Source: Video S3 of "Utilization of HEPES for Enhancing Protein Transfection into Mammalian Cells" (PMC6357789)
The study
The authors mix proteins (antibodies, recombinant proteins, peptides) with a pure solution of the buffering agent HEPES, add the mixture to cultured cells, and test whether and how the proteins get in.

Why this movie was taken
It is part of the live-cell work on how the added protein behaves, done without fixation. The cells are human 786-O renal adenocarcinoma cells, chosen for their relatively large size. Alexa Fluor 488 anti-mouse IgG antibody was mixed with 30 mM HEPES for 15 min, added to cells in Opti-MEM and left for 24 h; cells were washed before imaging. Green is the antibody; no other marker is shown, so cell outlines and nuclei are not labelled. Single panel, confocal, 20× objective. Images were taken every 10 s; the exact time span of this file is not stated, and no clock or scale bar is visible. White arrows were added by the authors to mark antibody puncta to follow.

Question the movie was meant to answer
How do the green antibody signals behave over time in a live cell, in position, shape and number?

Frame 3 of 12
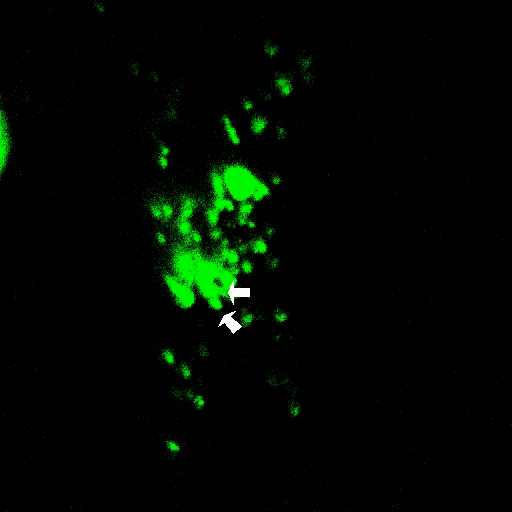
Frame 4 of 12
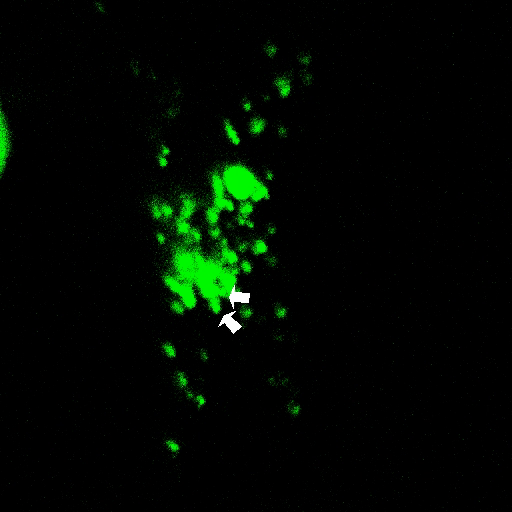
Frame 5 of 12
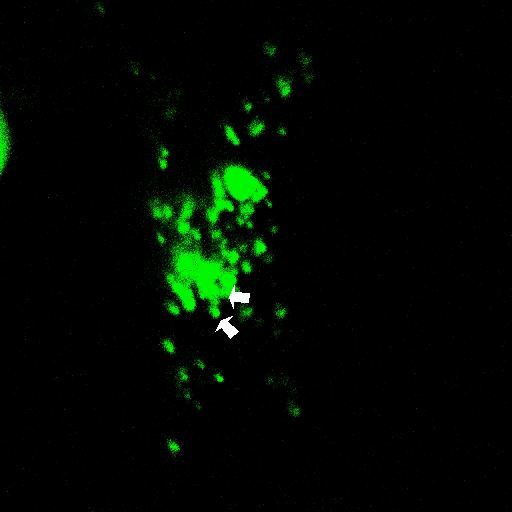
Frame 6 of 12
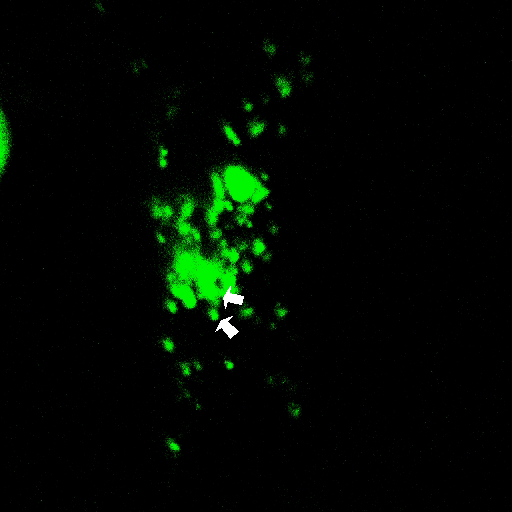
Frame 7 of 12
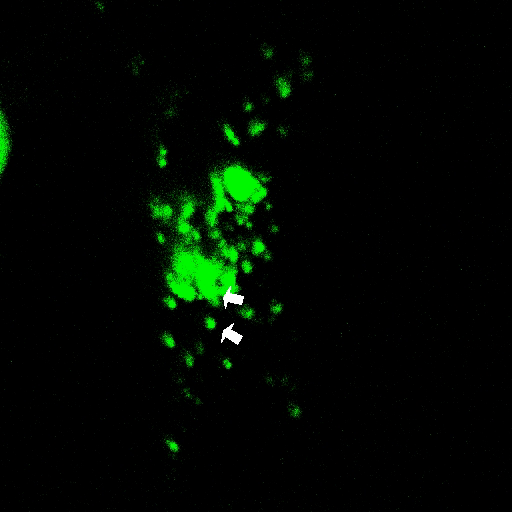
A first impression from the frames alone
A large antibody-filled compartment appears to shed a compact bead by stretching, necking and scission, and the bead does not rejoin. Seen: a lobe draws out into a finger (frames 3-4), gains a rounded tip on a thinner, dimmer bridge (5-6), then lies across a dark gap from a blunt stub (7). The bead stays compact and separate to frame 12. Known: endosomal and lysosomal tubules can be pulled by motors and cut. Inference: at 24 h the delivered IgG still sits in membrane compartments that can divide and pass cargo on, so it is not a rigid precipitate. The largest change is the jump between frames 6 and 7, as if tension was released. A separate vesicle sliding out from under the saturated mass is the main alternative.

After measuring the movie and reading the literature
Antibody bead leaves large mass; authors' own result
In one live cell, one bright bead of delivered antibody pulls away from a large antibody-filled mass; the authors already call this "fission", but two separate blurred objects moving apart would look the same.

What cannot be tested comes first. Showing that a membrane was cut needs a z-stack, unsaturated signal and a membrane marker, and this recording has none. The mass shows no loss of signal as the bead leaves: the adjacent box reads 472-476k before separation and 477-486k in the frames after. With 43-51% of that box clipped, this decides nothing.

What is seen, once, in one cell. In a live 786-O cell 24 h after antibody delivery, the lower edge of a bright antibody mass extends, forms a rounded tip on a dimming neck, and gives off a compact bead. The weakest point between bead and mass falls 231, 184, 100, 4 over main frames 4-7. Drift is at most 0.25 px. The bead keeps its size and signal to frame 12. The file mmc3 is the same recording, so it gives no independent repeat, but it shows the bead still separate at its frame 32. The first reader's description is correct.

What it means. Two tests speak against reading the neck as proof of scission. First, adding an image of the free bead to the mass without it gives necks of about 200 and 79-87 at the spacings of frames 5 and 6; the observed values are 184 and 100. Blur of two separate objects is enough, though the result shifts with the assumed edge of the mass. Second, one vesicle in mmc3 that is plainly free in frames 11-13 docks on the same mass in frames 14-18 as a round tip on a dim neck and then leaves, with no gain in signal. For fission, no bead is visible in frames 1-2 and the lobe tapers before the tip forms. I put a vesicle sliding out at about 55% and fission at about 40%. The large step between frames 6 and 7 is smaller than steps of a neighbouring punctum, so released tension is not needed. Motors, tubules and membrane enclosure of this mass are untested.

Is it new? No. Video S3 is titled "24 h Fission", Figure 5C shows this event, and the text calls fusion and fission typical endocytotic characteristics. Figure 6D shows only partial overlap with Rab5 and Rab7, in other cells. Lysosome splitting and kiss-and-run are established (PMC8610251), and even electron microscopy of joined late endocytic organelles left fusion and fission hard to separate (PMC8186482). What remains is a modest caution about a single example.

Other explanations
1. True fission, about 40%. For: tapering finger, progressive thinning, remaining stub. Against: the thinning is what blur of two separating objects gives. The box holding finger and bead rises from 46k to 62k over mmc3 frames 1-4, while the adjacent mass box stays at 472-476k, then rises to 477-486k in frames 5-8 after separation. No fall is seen, but 43-51% of that box is clipped, so this neither refutes nor supports fission.
2. Kiss-and-run or untethering of a vesicle that had docked before frame 1: included in the 55%; not testable, since docking was not filmed.
3. Passive break-up of a soft precipitate, under 5%. Against: compact bead moving among independently moving puncta. A solid cargo inside a membrane is not excluded.
4. Drift, focus change or splice: rejected.

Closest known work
PMC6357789 (opened): the same event in the same movie, reported as fission. Left as new: only the checks that one look-alike docking event and a two-object composite give the same appearance.
PMC8610251 (passages read): lysosome fission by vesiculation, tubulation and splitting, and kiss-and-run, described as known. Same kind of event, other cells and cargo.
PMC8186482 (passages read): electron microscopy of "hourglass" late endocytic organelles in HeLa knockout cells; the authors favour fusion but "cannot rule out fission". Same ambiguity at far higher resolution, in fixed cells.
PMC5412567 (abstract opening only): endosomal tubule fission by spastin and IST1; a possible mechanism, not tested here.

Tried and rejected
My own first reading that the frame-6 bridge is too bright for two objects (one-line profile): withdrawn after the composite test. That test depends on the mass edge position: moving the edge 2 px outward gives medians of 132-140 at the frame-6 spacing, so it shows that two objects suffice, not that they are correct.
Mass balance: no fall seen, uninformative. The wider region fluctuates by about 78k against a bead of 17-19k, and the mass is clipped.
Tension release from the 6-to-7 jump: within ordinary puncta motion.
A second emergence, the vesicle at (172,307): it appears beside the left lobe in mmc3 frame 2 (neck 114), dims to 37-66 in frames 3-7 without a fully dark gap, and is close again (166) at frame 8. Origin unclear, so not counted for either side.
Second splitting of the bead at mmc3 frames 15-18: best read as a dim vesicle passing it; bead signal 15k, then 18-20k, then 14k. The handover is inferred, and shedding of dim material by the bead is not excluded.
mmc3 as an independent repeat: rejected, same recording.

